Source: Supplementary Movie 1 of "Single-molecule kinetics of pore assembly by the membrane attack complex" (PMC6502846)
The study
The authors use rapid atomic force microscopy (AFM) on supported lipid bilayers to study how the human complement proteins C5b6, C7, C8 and C9 assemble on a membrane, and how fast each step is. There are no living cells.

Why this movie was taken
It is the main real-time recording at 30 °C. The bilayer is made of E. coli lipid extract on mica ("E. coli SLB" in the frames). Proteins purified from human serum are injected one after another during scanning, without washing, to final concentrations of 80 nM (C5b6, C7, C8) and 1.4 µM (C9); a label is printed for each protein added. It is a single panel. Colour reports height, not fluorescence: dark is low, bright is high. Each image is built line by line by a scanning tip, at 6.5 s per frame. The printed clock runs from 00:00:00 to 01:08:54; the paper sets time zero at C9 addition, so its times may not match this clock throughout. Field size is not stated and no scale bar is visible in the frames seen.

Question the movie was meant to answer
What, if anything, changes on the membrane surface after each protein is added, when, and how does any feature that appears change over time?

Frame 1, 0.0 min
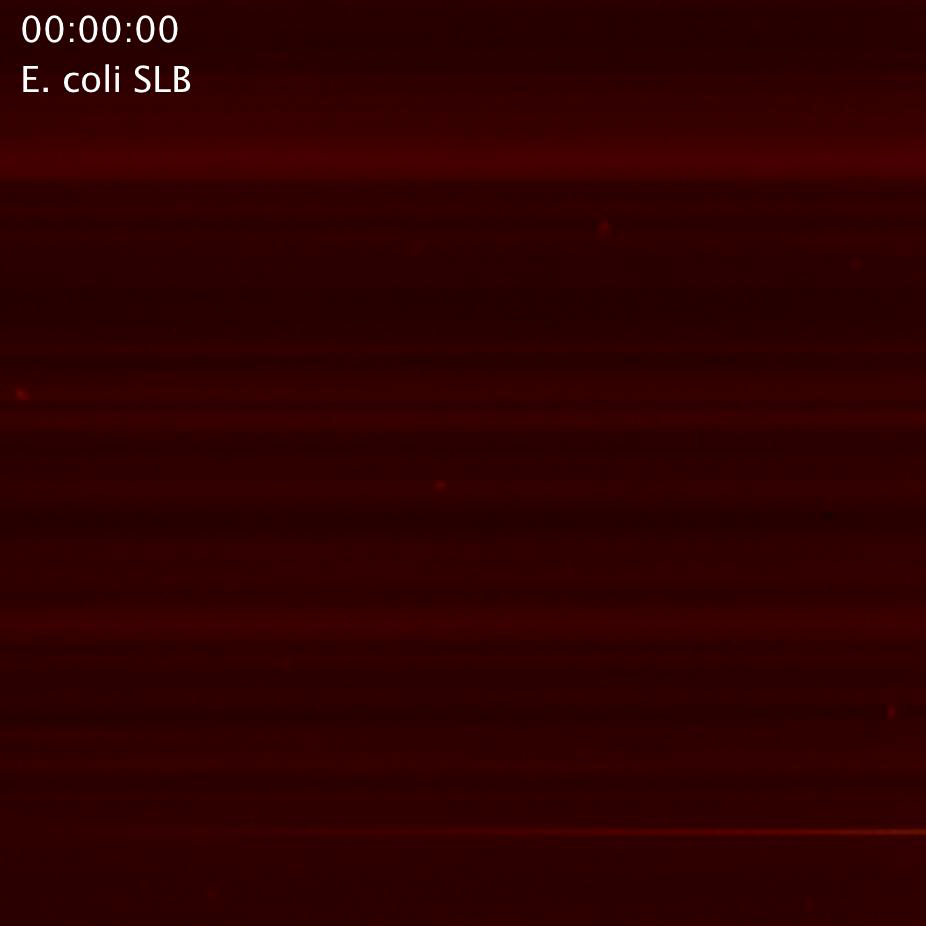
The membrane attack complex is complement's pore-forming weapon, rebuilt here from purified human proteins on a bilayer of E. coli lipids, with no cell, receptors or regulators such as CD59. From earlier structural and biochemical work, C7 binding to C5b6 exposes a membrane-binding surface that anchors the complex to lipid. C8 then joins and is the first component to push hairpins through the bilayer. C9 adds to C8 and then to itself, each copy unfurling two hairpins, until about 18 C9s complete a β-barrel roughly 10 nm wide inside, with the earlier components still in its wall. In a bacterium such holes breach the envelope. Adding the proteins in sequence asks which step first leaves something stable on the membrane, and how quickly C9 then builds the ring.

At present the lipid is alone, and the label names only the bilayer. The membrane is nearly flat and continuous, with no rings or arcs. The few isolated raised specks cannot be complement; they are probably adsorbed lipid or contaminants, and set the background for judging later binding. The bands across the field are line-to-line scanning noise, not membrane domains. Freely diffusing lipids would not be resolved at 6.5 s per frame.

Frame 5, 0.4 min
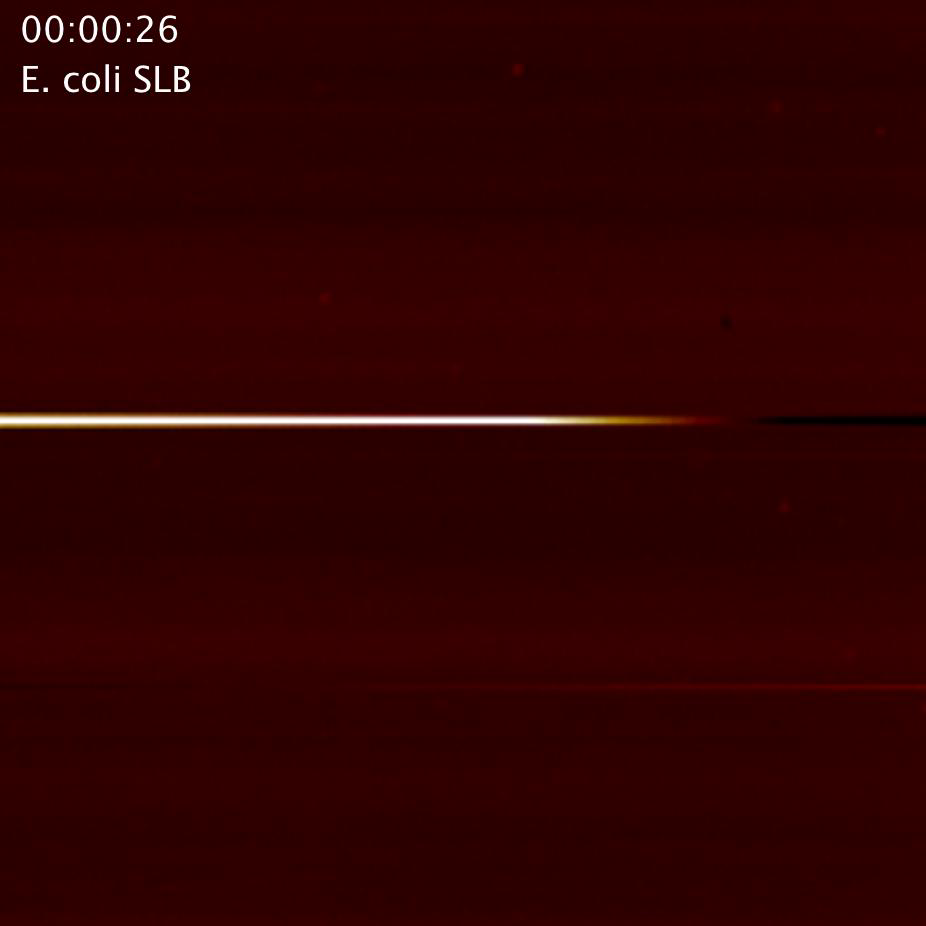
The bilayer is still without complement and has not changed: the label names only the lipid, and no arcs, rings or new population of particles has appeared over these 26 s. The raised specks and one tiny pit have kept roughly the same arrangement while shifting together, so the sample is drifting under the tip and these features are not diffusing independently. They are therefore probably stuck to the membrane or the mica beneath it, whereas lipids in a fluid bilayer would exchange places far too fast to be seen here.

The pit slightly qualifies my earlier description of a continuous membrane, as it is probably a small packing defect or gap. It cannot be a complement pore, since none of the proteins is present. The intense streak spans only a few scan lines and reverses in height along its length, so it reflects a brief disturbance of the tip, not material on the membrane.

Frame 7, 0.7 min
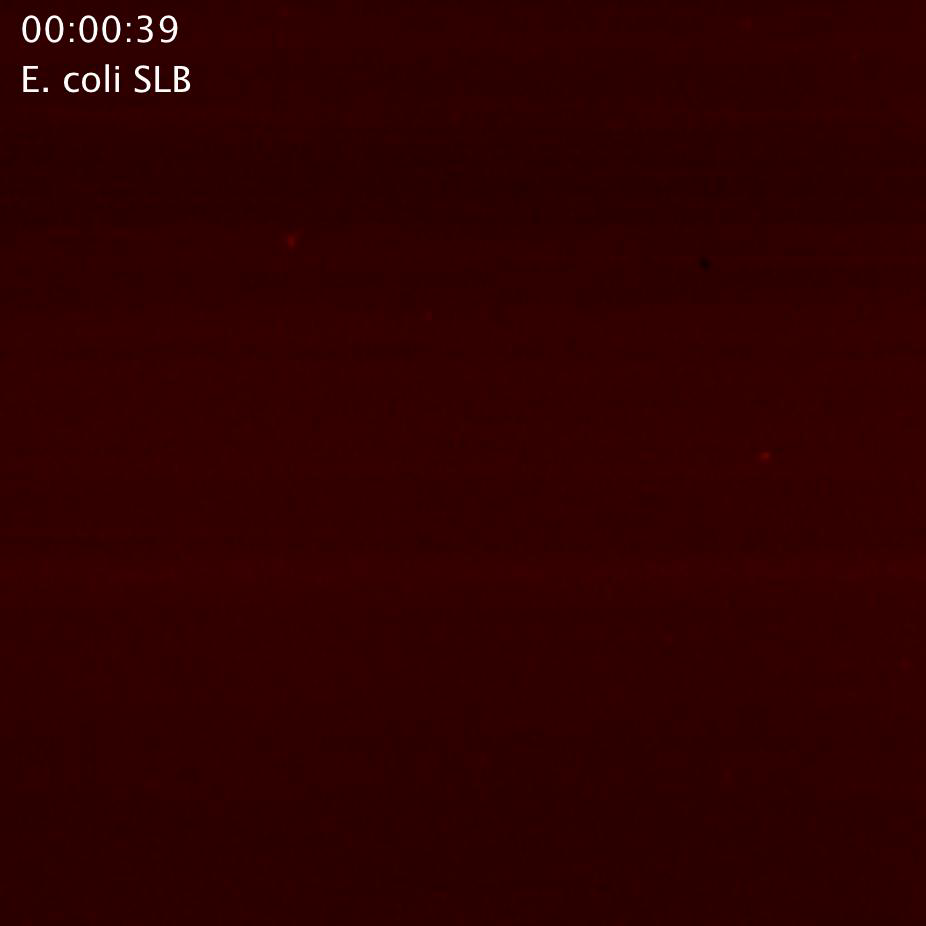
The bilayer remains bare lipid and shows no sign of assembly: the label still names only the membrane, and no arcs, rings or growing population of particles has appeared. The clearest raised specks and the small pit have again shifted together, keeping nearly the same arrangement, which supports the idea that they are held in place while the sample drifts. A few fainter specks cannot be matched between the frames, but they are too close to the noise to count as binding or loss.

The pit has neither visibly widened nor sealed in these 13 s, so it is probably a stable packing defect, perhaps pinned to the mica. The membrane crossed by the earlier streak is now smooth, with no scar or deposit, confirming that the disturbance was in the tip. Scanning alone is therefore not visibly tearing the lipid or creating pore-like features, a useful control before complement is added.

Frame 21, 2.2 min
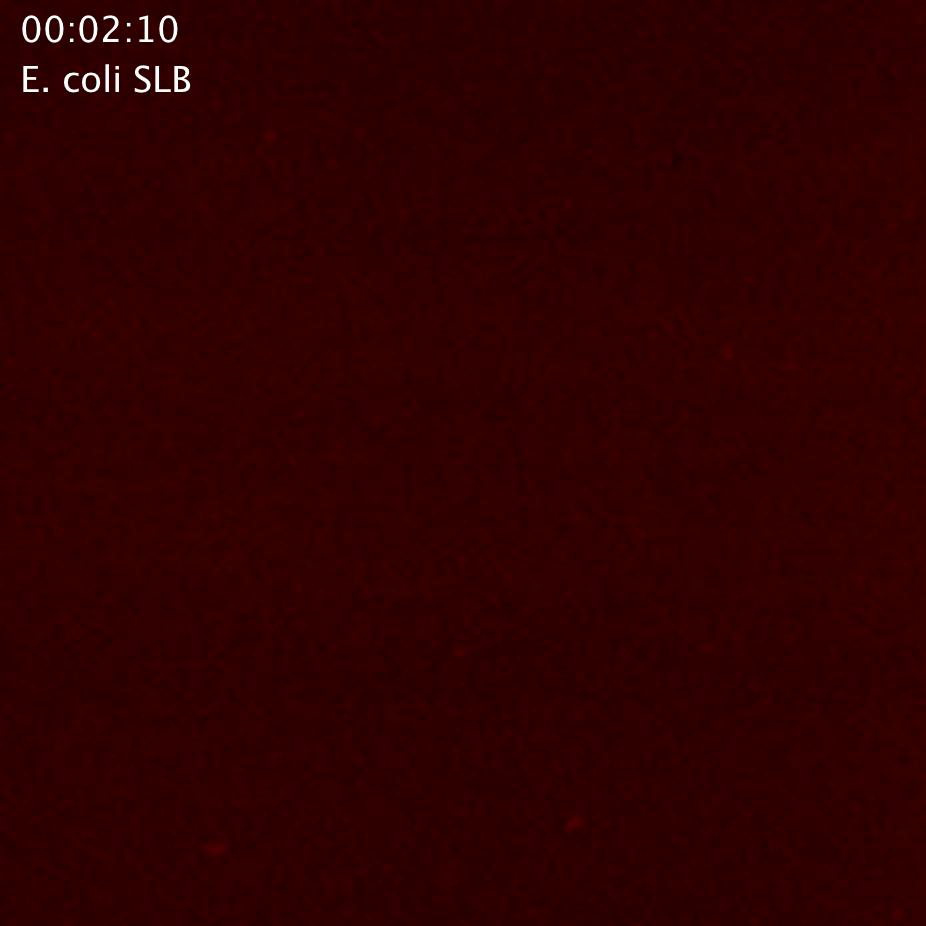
The membrane is still bare lipid and nothing has assembled on it: 91 s on, the label names only the bilayer, and no arcs, rings or growing crowd of particles has appeared. The two raised specks now near the lower edge are not new arrivals on the lipid. They came in across that edge early in the interval as the sample drifted, and have since kept their spacing to the older specks. The drift has slowed markedly, probably as the instrument settled thermally, and the specks still do not wander relative to one another, so they remain best explained as material stuck to the membrane or mica.

The pit also persists, though fainter against the noise. It has not clearly grown or sealed over about a minute and a half, which strengthens the case for a pinned defect. The finer grain across the lipid probably reflects changed scanning noise, not lipid reorganisation or a protein layer.

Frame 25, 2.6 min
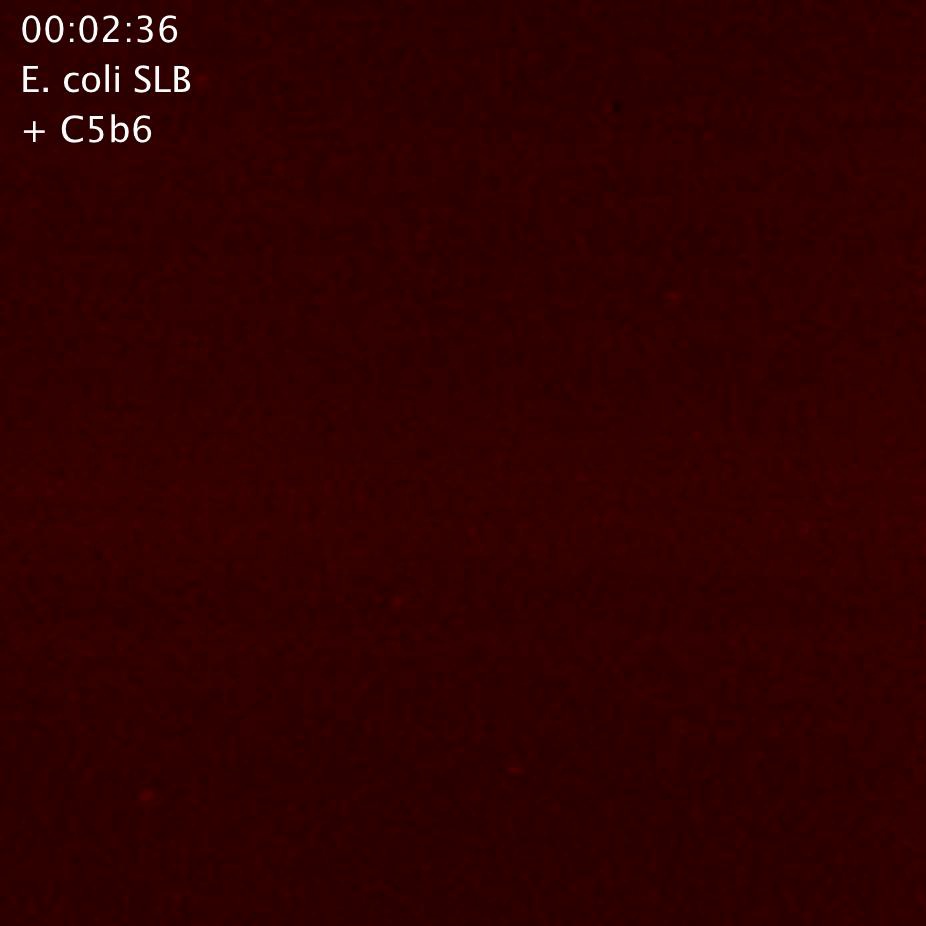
C5b6 has now met the bilayer, but it has left no visible stable structure on it in this first image after injection. Violent height swings partway through one scan, after which the C5b6 label appears, are almost certainly the injection jolting the tip, not membrane rupture. Afterwards the lipid is as smooth as before. The old specks and pit were still in place just before the jolt and have since shifted together, so the same patch of membrane survived, displaced under the tip.

C5b6 is soluble and lacks the membrane anchor that C7 supplies. In other work it associates only weakly and reversibly with membranes, favouring negatively charged lipids, which E. coli extract contains. Here it may be mostly in solution, or touching down and sliding too fast for line-by-line scanning to catch. Only seconds have passed and mixing may be incomplete, so slow binding is not yet excluded.

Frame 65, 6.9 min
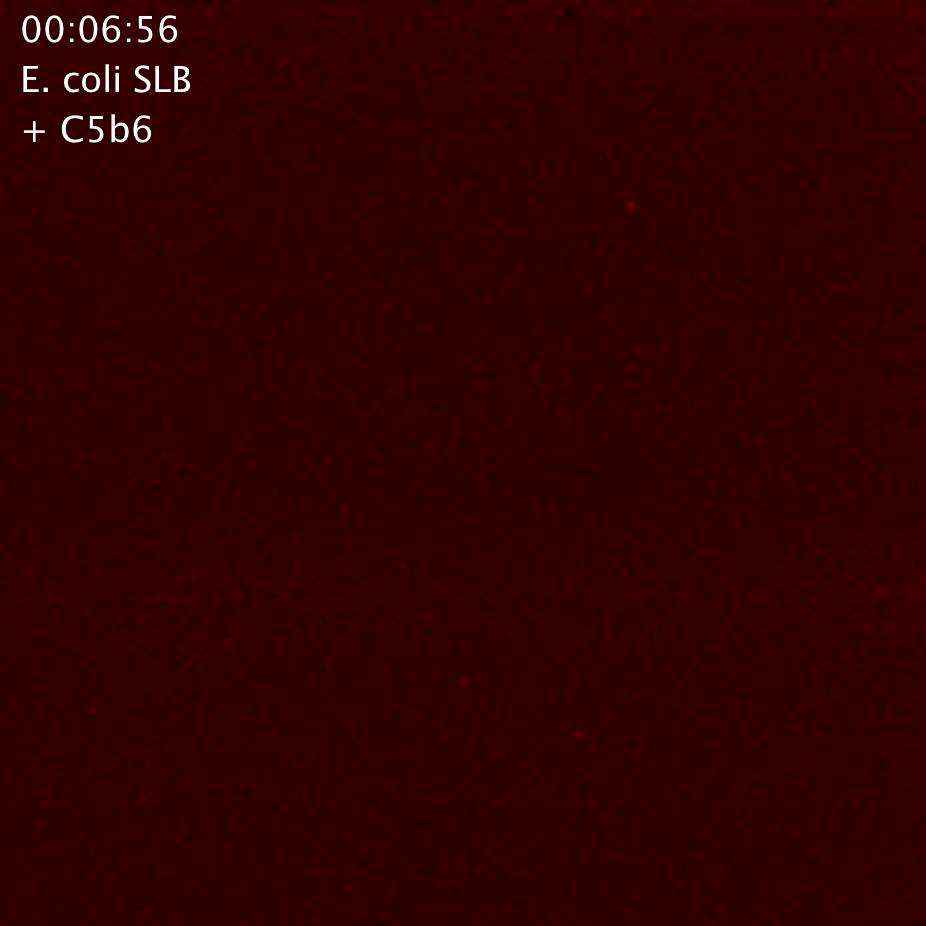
C5b6 has now been over the membrane for more than four minutes without building any visible layer, particle crowd, arc or ring, so slow stable binding, which I left open earlier, is now less likely. If every C5b6 stuck where it landed, a rough diffusion estimate at 80 nM gives thousands per square micrometre by now, and molecules this large should stand clear of the lipid if held still. C5b6 is therefore probably mostly in solution, or touching down briefly or sliding too fast to image; the movie cannot separate these. This fits the known need for C7 to create a firm lipid anchor.

The pit and clearest old specks have drifted together, keeping their spacing, and C5b6 has neither widened nor filled the pit. One extra speck has appeared near an older one, in the latest image only. It could be a single adsorbed molecule or contaminant, but is not evidence of general binding.

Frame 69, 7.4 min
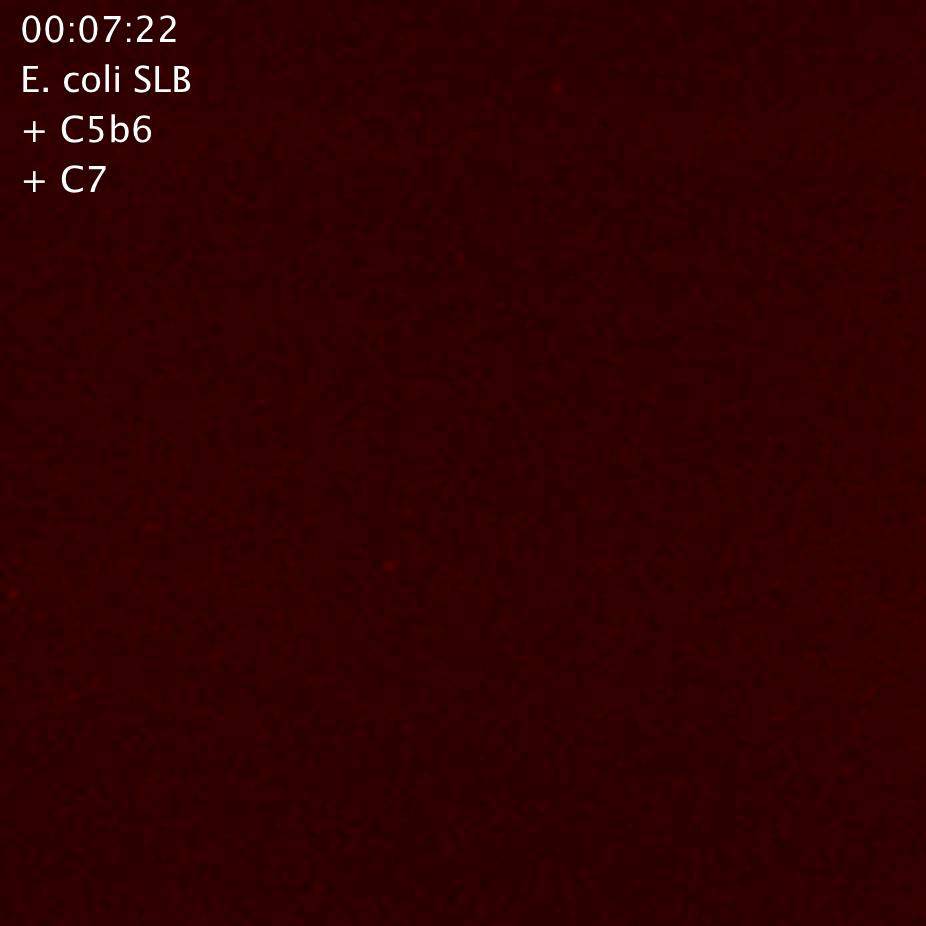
C7 has now joined C5b6 above the membrane, but no stable complex is visible in this image, scanned within about 26 s of the C7 injection beginning to register. In other work, C7 binding makes C5b6 lipophilic, and the short-lived C5b-7 must find lipid before it is inactivated, for example by aggregating in solution. Mixing and C5b-7 formation may therefore simply need longer. Alternatively, C5b-7 may already be anchored in the outer leaflet but sliding too fast to image, since it does not yet span the bilayer.

The violent height swings of the preceding scan are again almost certainly the injection jolting the tip, as the lipid emerges smooth and unbroken. The clearest old specks reappear together with their spacing kept, so they are not newly bound complexes; the same shift carries the pit out of view. One of the paired specks is no longer distinct, consistent with a weakly stuck molecule or contaminant leaving, though noise could hide it.

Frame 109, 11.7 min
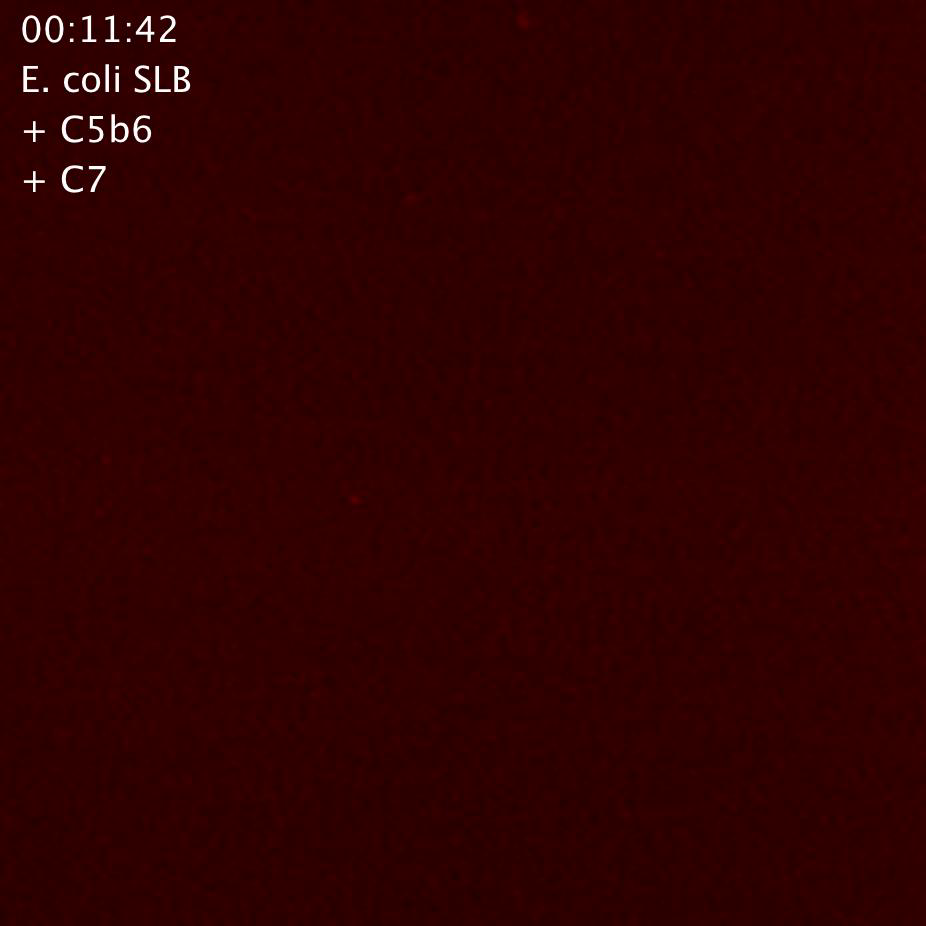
C5b6 and C7 have now been together for over four minutes, and the membrane still carries no lasting particles, arcs or rings, so slow mixing, which I allowed for last time, is no longer a comfortable explanation. In other work, C5b-7 forms readily and holds lipid firmly. It has therefore probably bound but slides in the outer leaflet too fast for line-by-line imaging, or is swept aside by the tip. Loss of most complexes by inactivation in solution would look the same, although no clumps have settled on the lipid. Later assembly could separate these, since pores need surviving C5b-7 to build on.

The clearest old specks have drifted together with their spacing kept, so they remain fixed material, not moving complexes. A brief height spike about a minute into the interval left no scar, so it was a tip disturbance. C5b-7 has not visibly disrupted the bilayer, as expected for a complex that anchors without spanning it.

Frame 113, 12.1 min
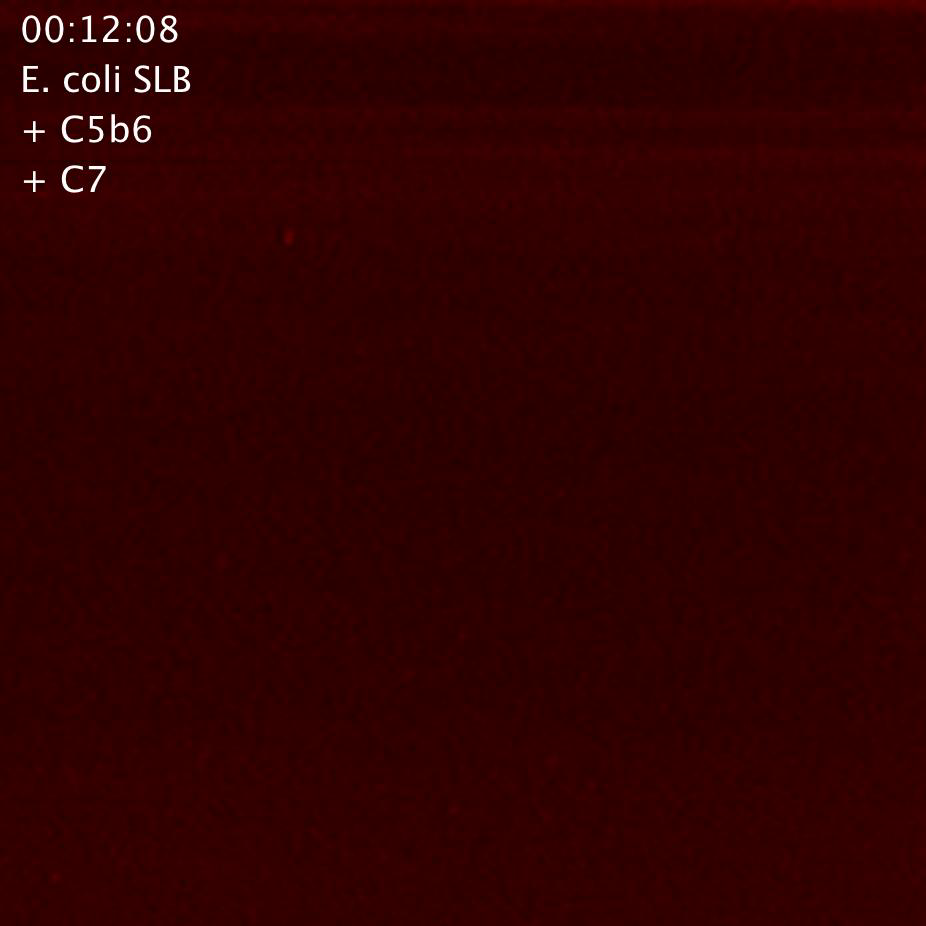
The membrane still shows no complement assembly. The scan in between is dominated by violent height swings, and the lipid then emerges smooth, without rings, arcs or a crowd of particles. The swings resemble those around the C5b6 and C7 injections, so this is probably C8 going in, but the label still lists only C5b6 and C7, so C8's arrival is not confirmed.

If C8 has just been added, it should find C5b-7 waiting in the outer leaflet. In other work, C8 joins it and pushes the first hairpins into the bilayer, which might anchor the complex more firmly. Seconds after an injection, mixing may be too incomplete to test that.

One old speck held its place in the calmer part of the disturbed scan. The jolt then displaced the scanned patch by more than a quarter of the field, and the brighter of the two specks now clear fits the old fixed speck after that shift. The other would have lain outside the earlier view. Neither is evidence of newly bound C5b-8.

